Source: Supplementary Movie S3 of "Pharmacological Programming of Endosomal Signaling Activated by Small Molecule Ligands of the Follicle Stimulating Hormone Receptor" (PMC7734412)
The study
The authors compare the natural hormone FSH with low molecular weight FSHR ligands (B3, T1 and T2) in HEK 293 cells expressing human FSHR, and test how each affects receptor trafficking and cAMP signaling.

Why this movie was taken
It belongs to a set (S1–S5) of live TIR-FM movies, which image the cell close to the coverslip, used to count receptor exocytic events under each treatment. The set is listed as DMSO, FSH, B3, T1, T2, so this one is most likely B3 (10 µM, about 5 min of stimulation); the file's own caption does not confirm the ligand. The single grey channel is FSHR tagged at its N-terminus with Super Ecliptic pHluorin (SEP), a pH-sensitive GFP that is bright at neutral pH, as outside the cell, and dim in acidic compartments. Filmed for 1 min at 10 frames per second, 37°C; printed clock 00:00:00 to 00:00:59. About half of the 600 frames may be repeats. No scale bar.

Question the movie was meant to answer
Does receptor return to the plasma membrane under this treatment, and how often and how brightly do individual events occur?

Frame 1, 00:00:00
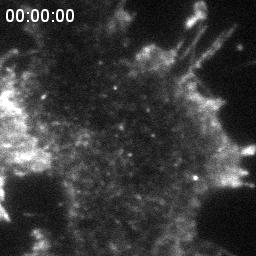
These HEK 293 cells carry human FSHR, a Gs-coupled receptor that raises cAMP when its ligand binds. From other work, activated FSHR is internalised, largely into very early endosomes, and much of it is recycled to the plasma membrane, so trafficking helps set how long the cell can signal. The SEP tag on the receptor's N-terminus faces the acidic lumen inside a vesicle and the neutral medium once the vesicle fuses. An exocytic event should therefore appear as an abrupt point flash that fades as receptors spread in the membrane. The test is how often, and how brightly, this happens after about 5 min of ligand, probably B3.

At this moment the cell already holds receptor at its surface: FSHR lines the adherent membrane as a dim, mottled sheet, and is brighter along the spread margins and thin, filopodium-like protrusions. A much brighter region beside it is probably a neighbouring cell expressing more receptor, though closer contact or overlapping membrane would also raise the signal. Several compact FSHR spots dot the dimmer footprint, one especially intense near the margin. They could be vesicles just fusing, receptor clusters in clathrin-coated pits, or endosomes not yet strongly acidified; only their lifetimes can separate these, so no recycling can be claimed yet.

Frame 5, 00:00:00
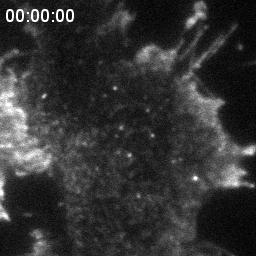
FSHR puncta stay in place through this interval of less than a second, and no new point flash appears, so no receptor insertion is visible yet. The intense punctum near the spread margin, the elongated one beside the brighter neighbouring region and several across the central footprint barely move, and their small brightness changes are no larger than the flicker. That favours receptor held in clathrin-coated pits or in tethered, weakly acidified vesicles over freely moving endosomes. It does not exclude a fusion that began before filming, because SEP-tagged GPCRs in other cells can leave a fused site in under a second or linger there for many seconds.

The brighter region changes faster: its mottled pattern and edge rearrange from moment to moment. The membrane there is probably ruffling or undulating towards and away from the coverslip, altering how much surface FSHR is lit without any receptor being delivered. The filopodium-like protrusions largely hold their positions.

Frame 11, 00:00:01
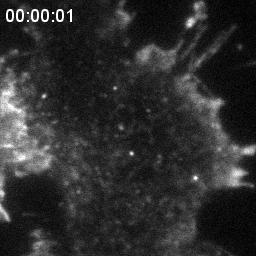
FSHR puncta now divide into persistent and short-lived ones, so the earlier suggestion that they might all be stably held receptor no longer fits. The intense punctum near the spread margin and the two toward the upper footprint stay put, as expected for receptor in clathrin-coated pits or tethered vesicles. One central punctum and one lower in the footprint fade into the surrounding membrane within about a second. Receptor dispersing after fusion could do this, but so could a vesicle withdrawing from the coverslip or re-acidifying, and no spreading halo is resolved.

Another central punctum dims, then returns brighter and slightly displaced. This is the best candidate so far for receptor delivery, but its unsteady brightness equally suits a weakly acidified vesicle jostling at the membrane, or a second vesicle arriving nearby. Without a sustained flash and decay, it is not a secure exocytic event.

The brighter neighbouring region keeps rearranging without a clear net advance, consistent with continued membrane undulation.

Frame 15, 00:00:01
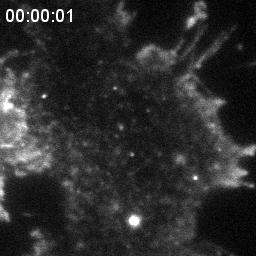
FSHR is now being delivered to the plasma membrane: in under half a second, two vesicles flash and release receptor into the membrane. One lies in the lower footprint, the other inward of the intense marginal punctum. Each appears abruptly where there was no obvious spot, then within about a tenth of a second turns into a dimmer, wider patch. Neutralisation of the vesicle lumen through a fusion pore explains the flash, and lateral diffusion of FSHR explains the spreading. A vesicle withdrawing or re-acidifying should dim without widening.

A third, far brighter event starts beside the lower one, intensifies over successive frames and has not yet dispersed. It is probably a larger or receptor-rich carrier whose FSHR stays confined at the fusion site, although its apparent size is inflated by saturation.

The intense marginal punctum persists, while the central candidate fades without a halo, so it remains unproven. Receptor return is therefore visible, but its dependence on ligand cannot be judged here.

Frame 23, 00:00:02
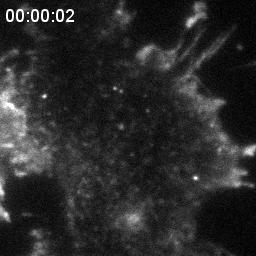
The third, brightest carrier now completes fusion and releases its FSHR into the plasma membrane, settling whether it was an exocytic event. Its receptor stays saturated and compact for about 0.6 s, then frays into a widening halo that, over about half a second, becomes a broad, dim patch with a residual centre. The lag probably reflects a narrow fusion pore or slow vesicle flattening before FSHR diffuses freely, although saturation hides the first escape.

A smaller vesicle also fuses in the lower-central footprint at the start of this interval: it flashes in one frame and is a wider, dimmer patch a tenth of a second later, so small carriers empty several times faster than the large one. The patch inward of the marginal punctum thins into the surrounding membrane, as expected for delivered receptor dispersing.

A new punctum appears beside the upper persistent one and stays compact, which fits a docked vesicle or receptor cluster as well as slow fusion. The intense marginal punctum persists without dispersing, so a stable cluster or tethered vesicle remains likelier.

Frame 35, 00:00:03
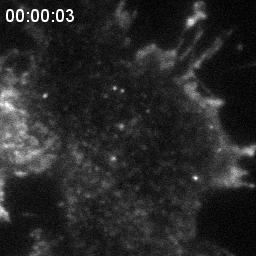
FSHR keeps returning to the plasma membrane: two more vesicles fuse within about a second, so delivery is repeated and spread over the footprint. The first flashes in the lower-central footprint, becomes a wider, dimmer patch within about two-tenths of a second and then thins away. The second flashes beside the brighter neighbouring region and is already a faint patch at the end. Both release receptor faster than the large third carrier, perhaps because they are smaller or their pores widen sooner. A compact FSHR spot has just lit up between the centre and the lower footprint, but its fate is undecided.

The third carrier's residual centre has now blended into the surrounding membrane, so most of that receptor was still leaving, not lastingly trapped.

The marginal punctum, the upper spots and the central one persist. For the newer upper spot, rapid fusion is now unlikely, favouring a docked vesicle or receptor cluster. The neighbouring region's folds keep shifting, consistent with ruffling. Ligand dependence still needs the control movie.

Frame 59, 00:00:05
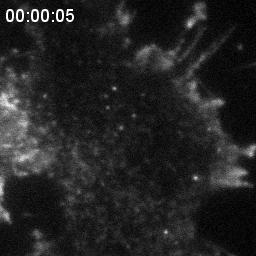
FSHR delivery goes on with small vesicles while part of the near-membrane pool travels in a mobile carrier. The undecided spot between the centre and lower footprint proves to be a fusion: within a tenth of a second it becomes a faint, wide patch that lingers for about half a second. Another vesicle flashes in the lower footprint near 4 s and fades over two- to three-tenths of a second with only a weak spread, so that delivery is probable.

The newer upper punctum leaves its stable neighbour and moves toward the centre while staying compact, covering most of the distance between about 4.5 and 5.5 s. I earlier favoured a docked vesicle or receptor cluster there, but this path better fits a weakly acidified endosome, probably carried along the cytoskeleton. The neighbour that stays put could still be a coated pit or tethered vesicle.

The compact punctum beside the brighter neighbouring region dims without widening, which argues against fusion. The last fusion's patch there thins away, as expected for dispersing FSHR. A spot that has just lit up near the lower margin is still compact, so it is only a candidate.

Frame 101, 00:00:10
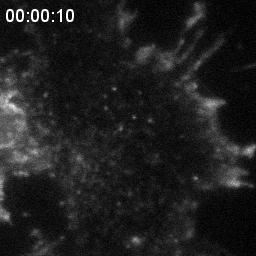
FSHR delivery to the plasma membrane continues as a run of single-vesicle fusions, with about six in this interval of some four seconds. Two come within a quarter of a second of each other near 6.5 s, one beside the brighter neighbouring region and one just below the central puncta; two near 8 s and 9 s are fainter; another follows beside the neighbouring region; and the brightest flashes in the lower footprint just before the interval ends. Each is a point flash that becomes a wider, dimmer patch within one- to two-tenths of a second, as expected when the lumen is neutralised and receptor diffuses away. Their scatter across the footprint shows that return is not confined to one site.

The spot near the lower margin behaves differently: it stays compact for about 1.7 s and then disappears without a halo. Withdrawal or re-acidification fits better than rapid fusion.

Most upper and central puncta flicker in place, so FSHR probably sits there in coated pits or tethered vesicles, and any mobile carrier among them has paused. The marginal punctum also holds position but dims, perhaps through bleaching or a small shift in depth or pH.

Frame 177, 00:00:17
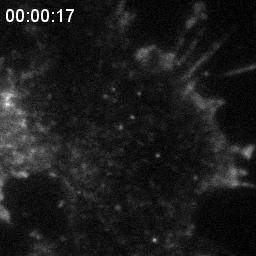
FSHR keeps reaching the plasma membrane, by about five fusions here. The patch left in the lower footprint disperses within about a second. Two small vesicles then fuse near the central puncta, near 10.5 and 12.5 s. At about 14.5 s two vesicles fuse side by side in the lower footprint within a tenth of a second: one is small and brief, the other much brighter, holding its receptor compact for about two-tenths of a second before it spreads. A further release follows inward of the marginal punctum and is the faint, wide patch still visible at 15 s.

Elsewhere FSHR is held rather than released. A spot near the lower margin becomes distinct around 12 s and stays compact for about five seconds, drifting slowly, probably a docked vesicle or receptor gathering in a coated pit. Several central puncta also persist. Two others flare near 12 s for well under a second and vanish without a halo, as expected for vesicles withdrawing or re-acidifying. A central spot that has just lit up is still compact. The marginal punctum dims near the end but stays in place.

A filopodium-like protrusion beyond the margin brightens along its length, probably by settling closer to the coverslip.

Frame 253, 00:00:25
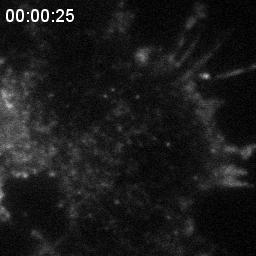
FSHR is inserted repeatedly in this interval, by about ten fusions in under eight seconds. At 18 s two bright vesicles fuse almost together, one in the centre and one in the lower footprint, each staying compact for two- to three-tenths of a second before leaving a broad patch. Others flash and spread near 19 s at the lower edge, at 21-23 s in the centre, the lower footprint and beside the brighter neighbouring region, and twice near 24 s in the central and upper footprint. The wide patch near 23 s in the lower-left footprint is a slower release: its receptor stays bright and irregular for about 0.7 s, then widens and dims. Release time therefore differs between carriers in the same cell, probably through pore opening or vesicle size.

Other FSHR spots do not release. One lights up by 22 s, becomes as bright as a fusion, shifts slightly, yet stays compact for over a second before it is lost, so brightness alone does not identify delivery. A spot in the lobed margin near 23 s also stays compact. The spot near the lower margin fades around 23 s after about eleven seconds, which favours a coated pit or docked vesicle.

Beside the filopodium-like protrusion, an FSHR spot brightens by 21 s and stays bright, which fits membrane settling onto the coverslip better than exocytosis.

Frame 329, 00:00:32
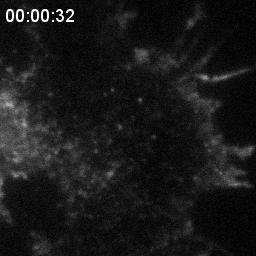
FSHR delivery continues, with four vesicles fusing over about seven seconds, each visible as a point flash that widens as it dims. They lie in the lower-right footprint near 26 s, the lower footprint at 29 s, somewhat higher at 30.5 s, and below the central puncta at 32 s. The last is the wide, uneven patch still present at the end; its flash a few tenths of a second earlier shows receptor release rather than local membrane undulation. The 29 s vesicle spreads into a broad patch within about two-tenths of a second.

A second FSHR spot at 29 s, just inside the lobed margin, behaves otherwise: it stays compact for about half a second and vanishes in one step without a halo, as expected for withdrawal or re-acidification.

Several central puncta persist or recur in place, as expected for receptor in coated pits or docked vesicles. One upper punctum brightens and shifts slightly while staying compact, perhaps a tethered carrier moving.

The spot beside the filopodium-like protrusion now joins it as one bright, bent strand. This supports membrane settling onto the coverslip rather than exocytosis. The brighter region's folds keep rearranging without net advance.

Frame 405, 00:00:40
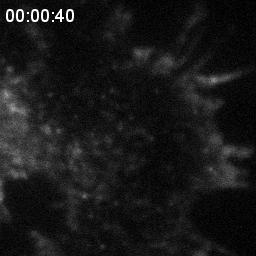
FSHR delivery is sparse through the middle of this interval and then resumes with one of the largest releases of the minute. A central vesicle fuses near 37 s, keeping a bright centre for two- to three-tenths of a second as its receptor spreads. Less than half a second later a receptor-rich carrier flashes in the lower footprint, holds its receptor compact for a few tenths of a second, and by 38 s has become a broad patch, which is uneven at 39 s and nearly merged with the surrounding membrane at 40 s. A fainter fusion follows in the lower-central footprint at 39.5 s. A wide, irregular flash at the lower edge near 35 s is only a candidate, because the membrane there is already uneven.

A compact FSHR spot beside the large release appears by 36 s and is still in place at 40 s, so it is probably a docked vesicle or coated pit that the neighbouring fusion did not disturb. Two spots near the brighter region, distinct by 39 s, also stay compact.

The patch from 32 s has dispersed by 34 s, as expected for delivered receptor. Softer focus at 40 s makes the late dimming of central puncta unsafe to read as release.

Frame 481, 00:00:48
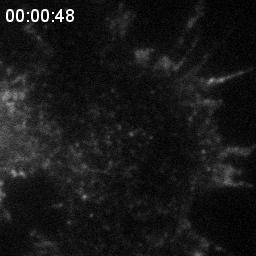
FSHR delivery resumes after a pause that cannot be read biologically, because the whole field blurs near 41-42 s and faint fusions would be lost. From about 44.5 s four vesicles fuse within three seconds: two small ones in the centre, a bright one in the mid-footprint at 46 s, and one higher in the footprint near 47 s. The 46 s vesicle brightens over two frames, then turns into a wide patch that merges with its surroundings by 48 s, which shows neutralisation followed by receptor spreading. A spot nearer the lobed margin at 45 s has too weak a spread to call.

Fine puncta reappear at once when focus returns, so the dimming at 40-41 s was largely focus rather than mass release or withdrawal of receptor. The lower compact spot is still in place at 48 s, about twelve seconds after it appeared, which favours a coated pit or docked vesicle. The two spots near the brighter region are lost by 44 s with no resolved halo, leaving internalisation, re-acidification or fusion during the blur open. That region's folds still rearrange without net advance.

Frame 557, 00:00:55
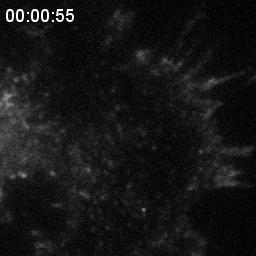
FSHR is delivered in a burst of about eight fusions over seven seconds. At 48 s two vesicles fuse within a tenth of a second, one beside the brighter neighbouring region and one just inside the lobed margin; the first holds its centre for several tenths of a second. A bright central vesicle flashes at 50 s and becomes the wide patch that has gone by 51 s. Near 51 s three more fuse, followed by one in the centre at 52 s and one in the lower footprint at 53.7 s. A small central spot at 49 s spreads too weakly to call.

One of the 51 s flashes arises at the long-lived lower spot, which had stayed compact there for about fifteen seconds. A fainter spot remains after the flash spreads. A docked vesicle may have fused and kept some receptor, or a second vesicle may have fused beside a stable cluster; this movie cannot separate them.

A new FSHR spot lights up in the lower footprint by 53 s, brightens at 54 s and is still compact at 55 s, which favours a docked, weakly acidified vesicle or a coated pit.

The brighter neighbouring region briefly forms a linear ridge around 53 s, consistent with a transient membrane fold. The bright filopodium-like strand dims at the end, perhaps because its shaft lifts slightly from the coverslip.

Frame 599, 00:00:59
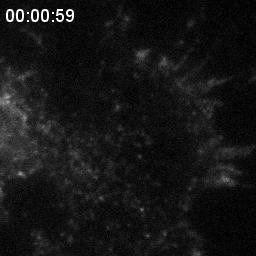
FSHR is still being delivered at the end of the minute, by two clear fusions. One vesicle flashes in the lower footprint at 56 s, close to the compact lower spot, and is a dim patch within about three-tenths of a second. Another brightens over two frames at about 58 s below the centre and spreads over the next few tenths of a second.

The lower spot itself remains compact and nearly still to 59 s. Six seconds without a halo makes rapid fusion unlikely and favours a coated pit or docked vesicle. Two central spots stand out near 59 s; one is lost and the other dims within under a second, neither with a resolved halo, so both remain candidates.

The neighbouring region's edge forms short ridges near 56 s and again at 59 s, supporting recurrent membrane folding rather than receptor delivery. The filopodium-like strand looks shorter, consistent with retraction or its tip lifting.

Across the minute, FSHR returns to the plasma membrane about fifty times in this footprint, in events ranging from faint, brief releases to a few receptor-rich carriers. Delivery continues from beginning to end with no secure decline. Whether the ligand, probably B3, drives it needs several cells and a confirmed vehicle control.

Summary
FSHR signals through Gs and cAMP. From other work, activated receptor enters very early endosomes and recycles to the surface (PMC5732320). SEP reports that return: receptor lights up as a fusion pore neutralises the vesicle lumen, then the spot widens and dims as receptor diffuses in the membrane.

At 0 s, FSHR already lined the adherent membrane, its margins and its protrusions. From about 1 s to 58 s, vesicles fused again and again across the footprint, about fifty in all. Most flashed within one or two frames and lost half their central brightness in about 0.2 s. A few receptor-rich carriers were brighter, notably at 1-2, 14, 18 and 37 s; the largest stayed compact for about 0.6 s before spreading. Other puncta stayed compact for seconds, probably receptor in coated pits or docked vesicles; one moved like an endosome near 4-6 s. Margins and protrusions rearranged throughout. Surface FSHR dimmed to about a third by 59 s, which bleaching and focus drift could explain, so it does not show net internalisation.

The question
Largely answered for this cell. FSHR does return to the plasma membrane, in about fifty flash-and-spread events in the minute, or 0.8 per second. Ten-second counts run from 13 at the start to 5 in the fourth block and 8 in the last; this is no secure decline, and a focus blur near 41 s hides some time. Faint fusions and those over the bright neighbour are not counted, and a few counted events may be false.

Brightness at the flash centre varied about threefold, with a median similar in the two halves of the minute; the largest carrier saturated.

Effect of ligand remains open. By the same criteria, the movie listed first, probably vehicle, shows one event, those probably of FSH and T2 show two or three, and that probably of T1 shows about as many as this one. The order would fit more frequent exocytosis with B3 and T1, but labels are unconfirmed, there is one cell each, and surface brightness differs. Constitutive delivery of new receptor is also not excluded here; for the related LH receptor, such events rise within 5 min of ligand and do not need protein synthesis (PMC5732320).

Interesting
1. Delayed release from the large carrier (1-3 s). FSHR took about 0.9 s to lose half its central brightness, against about 0.2 s for most vesicles. A narrow pore, slow flattening or local scaffolding could delay it. Confidence: moderate, limited by saturation. Test: faster, unsaturated imaging with a lumenal pH-sensitive cargo and a dynamin inhibitor.

2. Flashes stay equally bright while surface FSHR dims. Delivered receptor probably comes from an internal pool protected from bleaching beyond the illuminated layer. Events are no more frequent in the lower footprint than its area predicts, so no fusion hot spot is shown. Confidence: moderate for the brightness, low for the source. Test: block synthesis with cycloheximide, deplete APPL1, and follow events after bleaching the surface pool.

3. Protrusions rearrange, with a bright strand beside the margin by 32-40 s. Ligand-driven cAMP signalling might alter adhesion, or this may be ordinary motility. Confidence: high for the rearrangement, low for a link to FSHR. Test: image a membrane dye and a cAMP sensor, with vehicle and PKA inhibitor.

